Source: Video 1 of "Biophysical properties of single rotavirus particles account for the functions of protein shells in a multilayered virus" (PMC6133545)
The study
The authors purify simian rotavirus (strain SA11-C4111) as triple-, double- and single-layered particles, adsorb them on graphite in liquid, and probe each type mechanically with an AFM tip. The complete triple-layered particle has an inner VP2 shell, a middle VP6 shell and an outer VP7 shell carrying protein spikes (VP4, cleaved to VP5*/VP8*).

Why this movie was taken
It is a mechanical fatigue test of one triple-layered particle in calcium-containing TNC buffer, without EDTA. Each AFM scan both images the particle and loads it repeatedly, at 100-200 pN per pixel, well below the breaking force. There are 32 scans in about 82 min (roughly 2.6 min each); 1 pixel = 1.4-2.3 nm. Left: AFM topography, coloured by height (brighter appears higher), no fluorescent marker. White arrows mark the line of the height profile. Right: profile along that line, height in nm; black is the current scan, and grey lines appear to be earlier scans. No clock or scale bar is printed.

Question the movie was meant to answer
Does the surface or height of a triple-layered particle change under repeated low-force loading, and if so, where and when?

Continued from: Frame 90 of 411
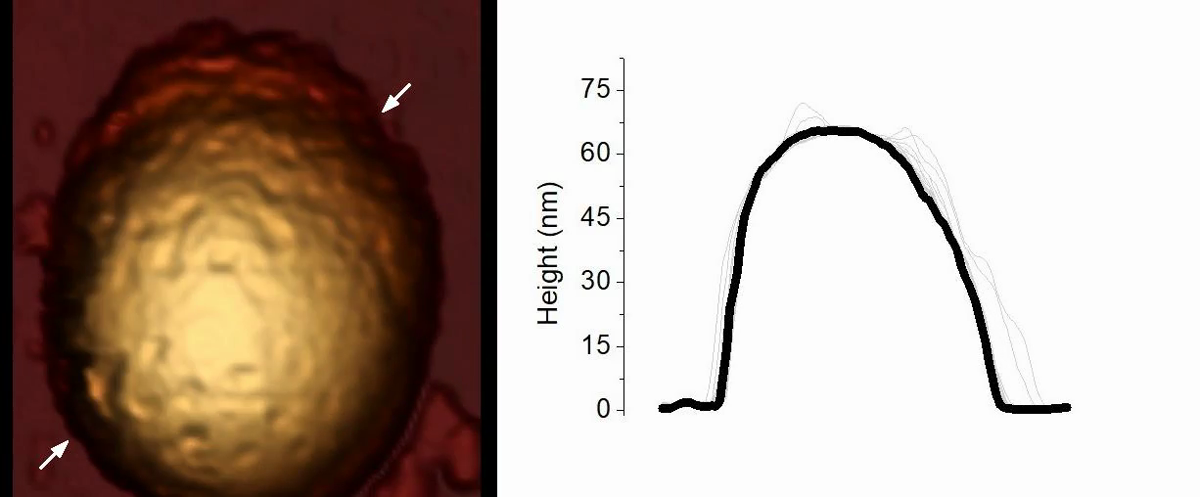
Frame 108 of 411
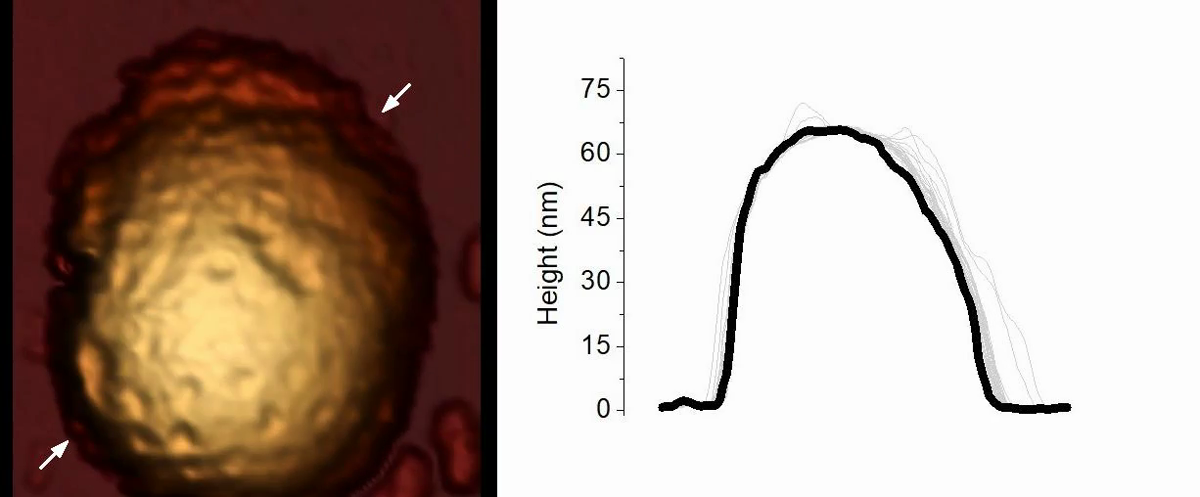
The outer shell now appears to be opening near the crest as well as on the flank, while the shells beneath still hold the top at about 65-66 nm. The short curved groove on the far side of the crest straightens into a furrow, stays in place, and ends longer and wider beside a raised, lumpy ridge. One of the four steps repeats the previous image with a new profile, so the straight furrow rests on two separate images. Because a groove had already held this place for several scans, it is probably real damage that is growing.

The profile, which crosses near the furrow's upper end, gains small steps and drops about 3 nm on the far upper slope, mostly in the latest scan. That is close to the thickness of a VP7 layer, so VP7 trimers may be separating along weakened contacts, their edge lifted or pushed aside by the tip. A single line on a slope cannot prove that VP6 is exposed.

On the near flank, the old facet has lengthened and its furrow is darker. Higher up on the same flank a second bright facet has appeared behind a dark notch with a small projection, so outer-layer protein is probably coming loose at another site too.

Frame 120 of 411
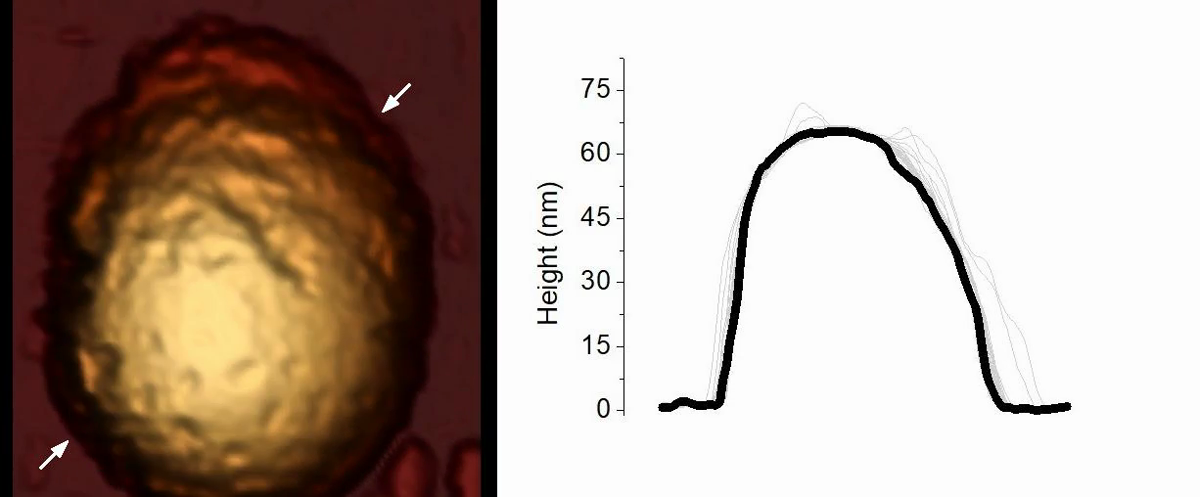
The outer shell is splitting further along the furrow beside the crest, which has become the main growing site of damage, while the capsid still holds the crest at about 65-66 nm. Over three further scans (about 8 min) the furrow's lower end barely moves, but its other end advances step by step around the far side of the crest. Growth from an existing break suggests that VP7 trimers beside it have lost neighbours and so yield more easily to the same gentle force.

The ridge beyond the furrow divides into separate lumps, probably outer-layer protein being loosened or pushed aside. The profile now has a clearer shoulder, falling abruptly from about 62 to 57 nm. Part of that is the particle's own slope, so it fits a missing or displaced VP7 layer without proving that VP6 is exposed.

On the near flank the small projection was gone by the next scan, but the second facet behind it has stayed in all three, and the older facet with its furrow persists too. The outer coat is therefore disturbed at two lasting flank sites. The shallow grooves on the other side of the crest still change in sharpness from scan to scan.

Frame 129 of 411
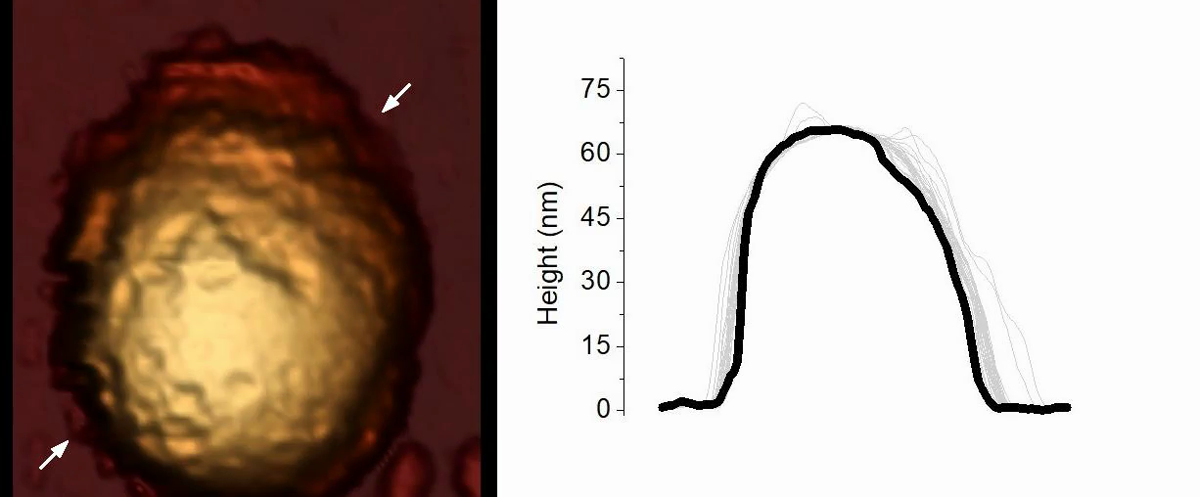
The particle narrows abruptly in the latest scan while its main break becomes more connected around the crest, and the capsid still carries the load at about 65-66 nm. The visible outline shrinks by roughly 9% in area, the profile loses width on both flanks, and the particle's centre barely shifts. A displaced cut alone would not do that, so outer-layer protein may have been lost around the sides. Changed tip contact remains an alternative, since an earlier one-scan change widened the outline by a similar amount.

The furrow keeps its place through both scans. The groove on the other side of its upper end deepens and meets it at an angle, so the two now frame the crest. VP7 trimers bordering the break probably lose neighbours and give way in turn. A scan-line jump cuts across the new limb, however, so a brief slip may have exaggerated it. The profile's abrupt drop to about 57 nm has moved toward the crest and the slope below it lies about 2 nm lower, consistent with the break's edge retreating, though not proof that VP6 is exposed.

On the near flank, the lower facet, still present one scan ago, has broken into a small point in a dark, streaked, ragged edge, while the upper facet remains. The profile steepens there above a small step near 10 nm, where loosened protein is probably being swept off.

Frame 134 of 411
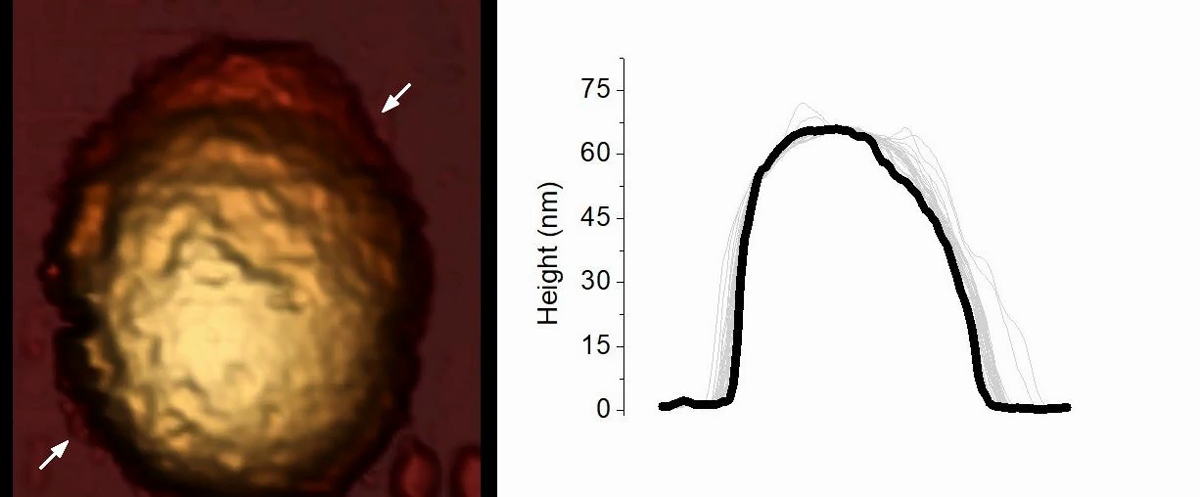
The outer shell's break now runs as a continuous bent furrow around the far side of the crest, while the capsid beneath still holds about 66 nm. The scan-line jump across the newer limb has gone but the limb remains, deeper-looking and joined to the main furrow, so a brief slip did not create it. At the furrow's lower end a small pit with a raised lip has appeared, which may be the break extending or protein lifting there; one scan cannot separate these.

The profile keeps its abrupt drop to about 57 nm, starting slightly nearer the crest, and the far upper slope now lies 5-6 nm below its level before the furrow straightened. This fits VP7 trimers yielding next to existing gaps, though slope and cut contribute and VP6 exposure is still unproven.

The particle stays as narrow as in the previous scan, so the shrinkage was not a one-scan flicker. On the near flank the 10 nm step has vanished, so it was probably loose material or poor tracking. A small jagged facet with a dark furrow is visible again at the lower site, and the upper facet is bright and sharply edged. By my scan count this is the thirty-second and last scan: roughly 80 minutes of gentle loading has produced local surface damage and a slimmer outline, without collapse.

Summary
Rotavirus surrounds its RNA with VP2, VP6 and VP7 shells. From other work, calcium holds the VP7 trimers together, and VP7 clamps the VP4 spikes, so the outer coat can be shed on entry. Here calcium stayed present, and the particle faced repeated gentle force. Times are estimated from the scan count.

At the start, knobs that were probably VP4 spikes surrounded the centre. By about 5 min most had collapsed or gone, while the body stayed up. A left-side remnant and a separate, mobile point on the right flank lasted until about 36 min. Most surface changes until then were reversible, so several early hints of VP7 loss did not hold up. Short grooves beside the crest held their places from about 39 min, and a near-flank defect appeared at about 41 min. At about 60-65 min one groove straightened into a furrow, which then lengthened and joined a second groove into a bent break by about 80 min; a second flank defect appeared at about 65 min. In the last two scans the outline shrank by about a tenth. VP7 was probably loosening at these sites. The crest stayed near 65-67 nm from about 5 min onward, so the particle never collapsed.

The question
Yes: the surface changed under low force, while crest height hardly did. The movie answers this partly. Frames 1-9 show the early loss of knobs (0-5 min), and frames 22-60 show mainly reversible rearrangement. Frames 69-134 show the flank defects (from about 41 min), frames 65-99 the stationary groove and frames 99-134 the growing break beside the crest (about 60-80 min). By frame 134 the far upper slope lies 5-6 nm below its level at 41-60 min, compatible with local VP7 displacement or loss. One line on a slope and tip changes prevent proof that VP6 is exposed. One particle, with no unscanned control, also cannot separate force from elapsed time. Companion recordings, one particle each, help: when calcium is removed, the crest falls steadily to about 62 nm as the coat peels off, and a double-layered particle under lower force falls from 54 to about 33 nm in 45 min. The calcium-held outer coat therefore probably protects what lies beneath.

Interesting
1. The presumed spikes failed long before the shell. VP4 may bend or detach without destabilising VP7 at once. In a companion particle at about half the force, similar knobs lasted some 15 scans, and the double-layered one had none, so the knobs are probably VP4 and their loss may depend on force. I am moderately sure. Antibody-labelled VP4 and a series of forces in one buffer would test it.

2. The crest-side break started from a small groove that had stayed still for about 20 min, then grew mainly from one end and joined a neighbouring groove. VP7 trimers with missing neighbours may be less well held, so damage spreads locally. I am moderately sure of the growth, less sure of the cause. Faster AFM with lattice resolution could show whether trimers leave from the edge, and varying calcium or cross-linking VP7 should change the rate.

3. Lasting damage gathered at two sites on the near flank and beside the crest, while the crest itself held. Oblique contact on steep sides may harm the coat more than load on top, or these sites may have been weak already, perhaps where spikes were lost. In fatigue imaging of this kind the tip is usually lifted between pixels (PMC13031453), which should limit sideways drag. I am unsure. Rotating the scan direction, comparing many particles, and leaving some unscanned for 80 min would help separate these.

